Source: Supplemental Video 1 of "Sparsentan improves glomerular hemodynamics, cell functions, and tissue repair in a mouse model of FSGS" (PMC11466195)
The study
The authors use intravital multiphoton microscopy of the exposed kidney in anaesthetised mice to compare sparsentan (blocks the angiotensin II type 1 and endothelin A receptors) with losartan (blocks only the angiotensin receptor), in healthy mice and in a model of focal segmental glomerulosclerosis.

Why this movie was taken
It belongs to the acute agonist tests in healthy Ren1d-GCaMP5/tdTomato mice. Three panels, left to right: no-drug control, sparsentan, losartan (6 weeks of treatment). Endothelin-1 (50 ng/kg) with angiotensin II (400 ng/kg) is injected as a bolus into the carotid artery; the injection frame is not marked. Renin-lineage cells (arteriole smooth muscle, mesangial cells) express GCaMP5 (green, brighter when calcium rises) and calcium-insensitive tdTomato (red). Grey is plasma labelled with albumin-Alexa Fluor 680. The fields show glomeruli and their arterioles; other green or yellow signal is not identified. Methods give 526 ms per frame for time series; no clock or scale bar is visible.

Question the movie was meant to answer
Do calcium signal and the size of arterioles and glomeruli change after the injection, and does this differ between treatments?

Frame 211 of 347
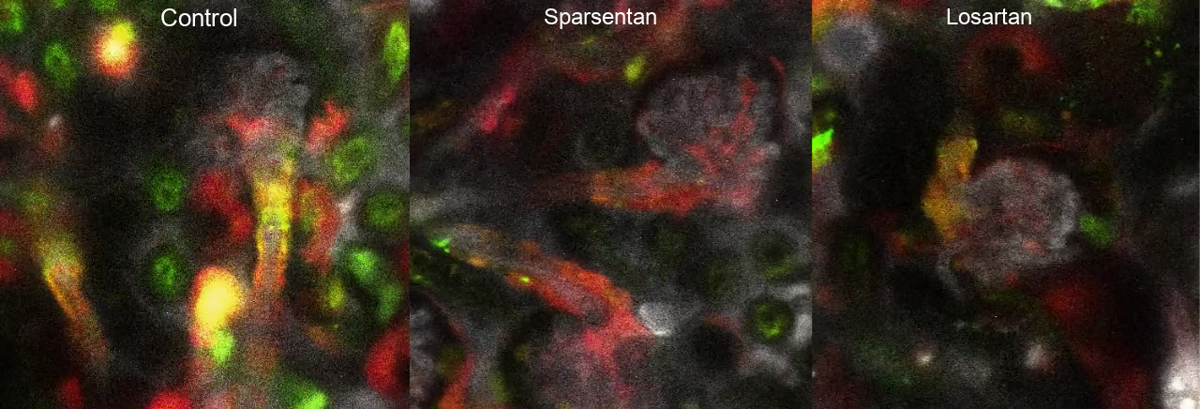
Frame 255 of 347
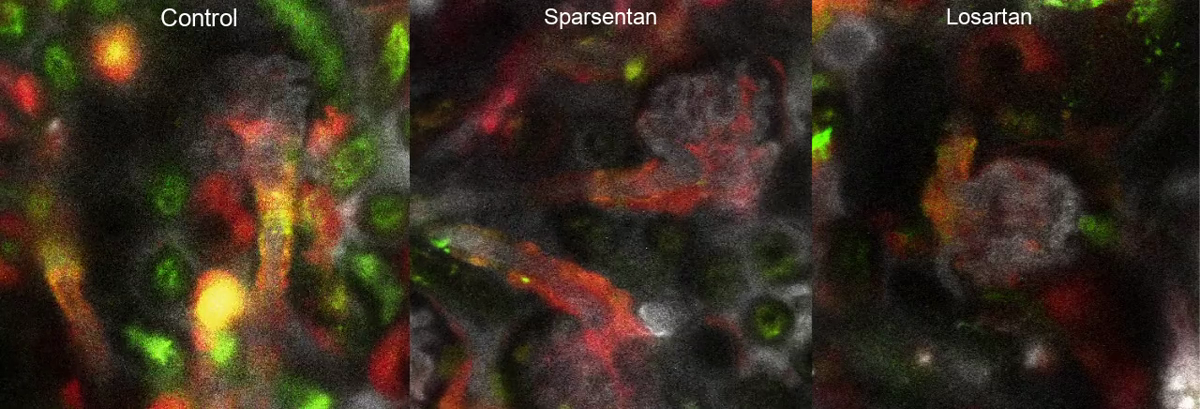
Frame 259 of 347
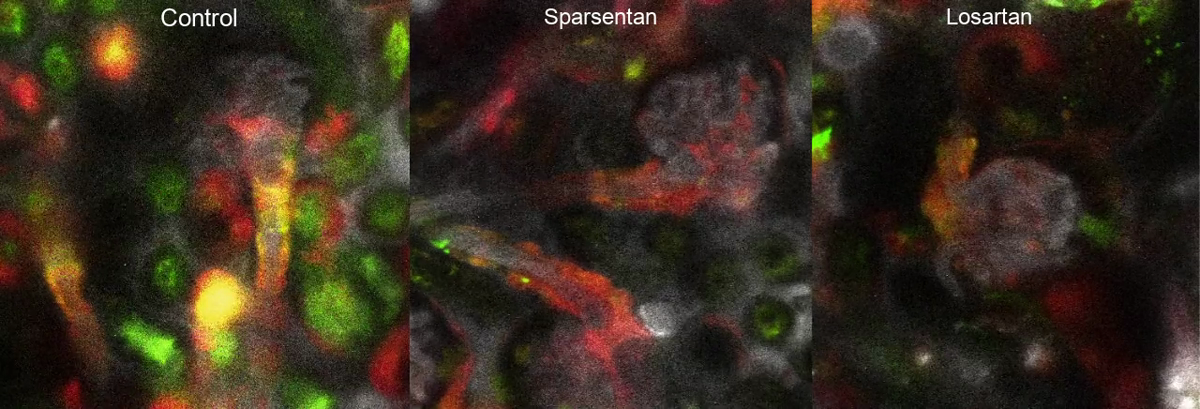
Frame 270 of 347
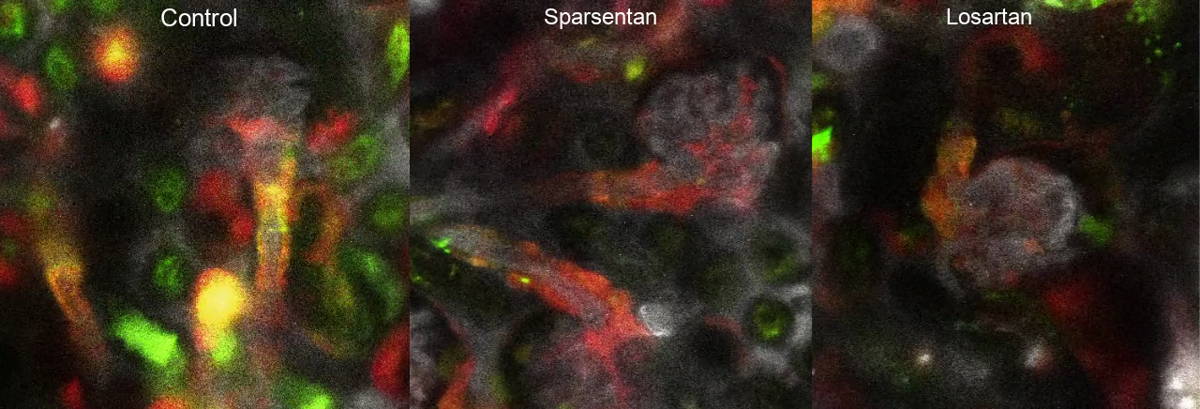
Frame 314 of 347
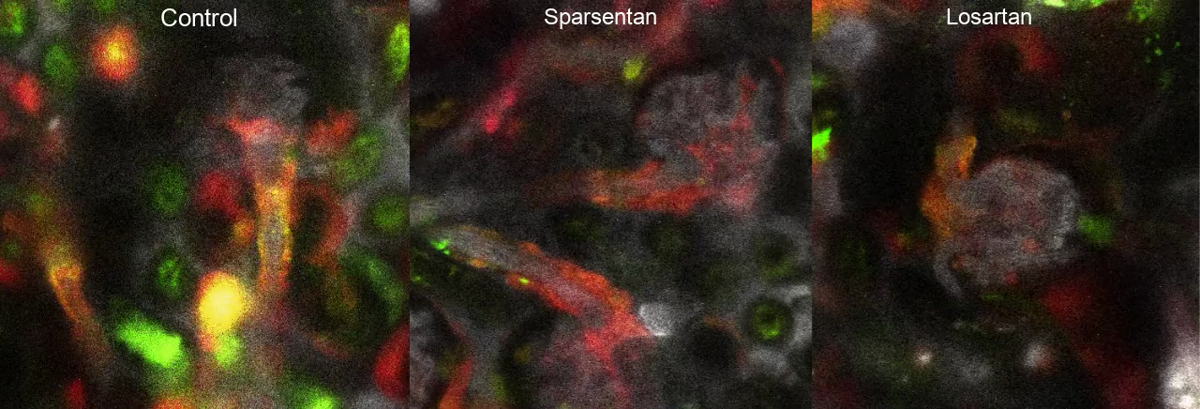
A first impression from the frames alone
Fluorescent material appears in sequence in separate tubule-like profiles and clears, like a luminal bolus in transit. Seen: at frame 255 an elongated profile by the tuft is bright. By 258-259 it has faded, while the strand's hollow and a larger round profile below are filled. By 267-270 both are dim, with a dark centre in the hollow. The arteriole, small flanking cell and tubules on the other side hardly move, which argues against a whole-field focal shift. The hollow already carried some GCaMP5-channel signal from about frame 198. Inference: fluid that pooled while filtration was low may have been flushed along connected segments when flow resumed. It is unexplained why this material emits in the GCaMP5 channel, since the plasma dye is far-red. Released reporter protein or an autofluorescent filtrate are possibilities.

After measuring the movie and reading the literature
Glowing fluid runs through a narrowed kidney tubule
In one untreated mouse, about two minutes after a constrictor injection, a green-glowing front appears in order in three tubule-like profiles beside the arteriole, and one of them, narrowed since the injection, widens to a dark open channel behind it.

No z-stack, tracer or spectrum exists for this movie, so connection, fluorophore and cause cannot be settled. What follows is one event in one field of one animal: 1 of 3 panels, and 0 of 1 other movie.

The event is real and ordered. Green signal enters an elongated profile at the upper edge at frame 254, reaches its lower end at 256, fills the hollow beside the arteriole at 256-257 and a rounder profile below at 257-259, then fades; all three exceed baseline by tens of noise units. Landmarks at the arteriole pole and on the left move less than half a pixel and sharpness is flat. Signal across the top profile has one central peak and the lower one fills as a disc, as a lumen would.

One of the three profiles also changes calibre. The tdTomato strand bounding the hollow moves inward by up to 18 pixels after the injection and returns as the front passes, leaving a dark lumen. The narrowing is uneven: it is greatest near frames 80-90, eases by 96, and deepens again before the event. The lower profile does not show a comparable collapse. Green signal in the top profile and hollow rises slowly beforehand and ends lower than before the event, consistent with pooled fluid being cleared.

The first reader's bolus reading is therefore favoured, but only in part. Hollow and lower profile are continuous in plane, whereas the gap from the top profile is dark mid-way. An earlier grey pulse ran in the opposite order, lower before hollow. A lower-left profile lights at frames 248-255 and never clears; it may be distal cells with sustained calcium, as in Supplemental Video 2, or trapped fluid. Plasma returned to the tuft about 95 s before the final widening, so returning filtrate is a plausible driver but was not measured.

Colour does not decide the fluorophore. The added signal is redder than GCaMP rises in one arteriole and a red cell, but overlaps the rise in the reporter-positive strand. Residual Lucifer Yellow is a mundane candidate, since the study used it for filtration measurements and filtered dyes concentrate in distal lumens; its presence here is not stated.

The paper neither describes nor plots this; Figure 2 shows only baseline and early peak. Fluorescent fronts in tubule lumens are routine in filtration assays, the nearest being PMC8210690. What remains new is a single unplanned example of luminal transit with widening of a narrowed profile after these constrictors. It is modest evidence for expected physiology.

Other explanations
1. Calcium wave in tubule cells (0.15). For: paper reports a delayed distal-tubule wave in Video 2, which I see as sustained cell-by-cell wall filling; colour cannot exclude GCaMP (strand). Against, for the right-hand event: central rather than wall filling, clearance in a few frames, no tdTomato along the top profile, then a dark lumen. About even odds for the sustained lower-left profile.
2. Local tissue tilt or focal shift bringing bright profiles into plane (0.07). For: 0.3-1.4 px shifts of some neighbours, red strand displaced. Against: stable pole, left tubules and sharpness, ordered front, and signal that ends below its start. A z-stack is needed to close this.
3. Blood-borne pulse (0.03). Against: plasma channel unchanged in the top profile, only +11 in lower.
4. Shed cell or released reporter in the lumen: an option for the fluorophore under luminal transit, not excluded.
5. Splice, duplicate or display artefact (<0.01): none found.

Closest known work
Nearest: PMC8210690 (opened, passages): Lucifer Yellow injected in mice, detected at 500-550 nm, tracked as it moves along a proximal tubule. Same: fluorescent front in a tubule lumen. Differs: deliberate dye, open tubule, no vasoconstrictor. Left as new: only an unplanned front with widening of one narrowed profile after ET-1+AngII, n = 1.
PMC9192459 (opened, passages): FITC-dextran transit in S1 for SNGFR, SNGFR reduced after ischaemia.
PMC8988037 (opened, passages): earlier-injected filtered dye is concentrated in distal tubule and collecting duct lumens; supports a residual-dye source.
PMC3797415 (abstract only): flow-induced calcium in collecting duct.
PMC11466195 (source): distal-tubule calcium wave.
That tubules close when filtration stops is established knowledge from memory, not tested here. Eight searches found no imaging of it after ET-1/AngII; the search covers open titles and abstracts only.

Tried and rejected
Field-wide focal shift, frame repeats and plasma pulse as the green signal rejected. Colour as proof against GCaMP dropped: the strand overlaps, and in Video 2 distal cells gave about 0.05 but arteriole 0.8-1.0. 'Shut throughout' dropped after the red-only test showed partial recovery near f96. A single connected path dropped after the top-to-hollow gap test. Automatic arteriole width was too noisy to use.

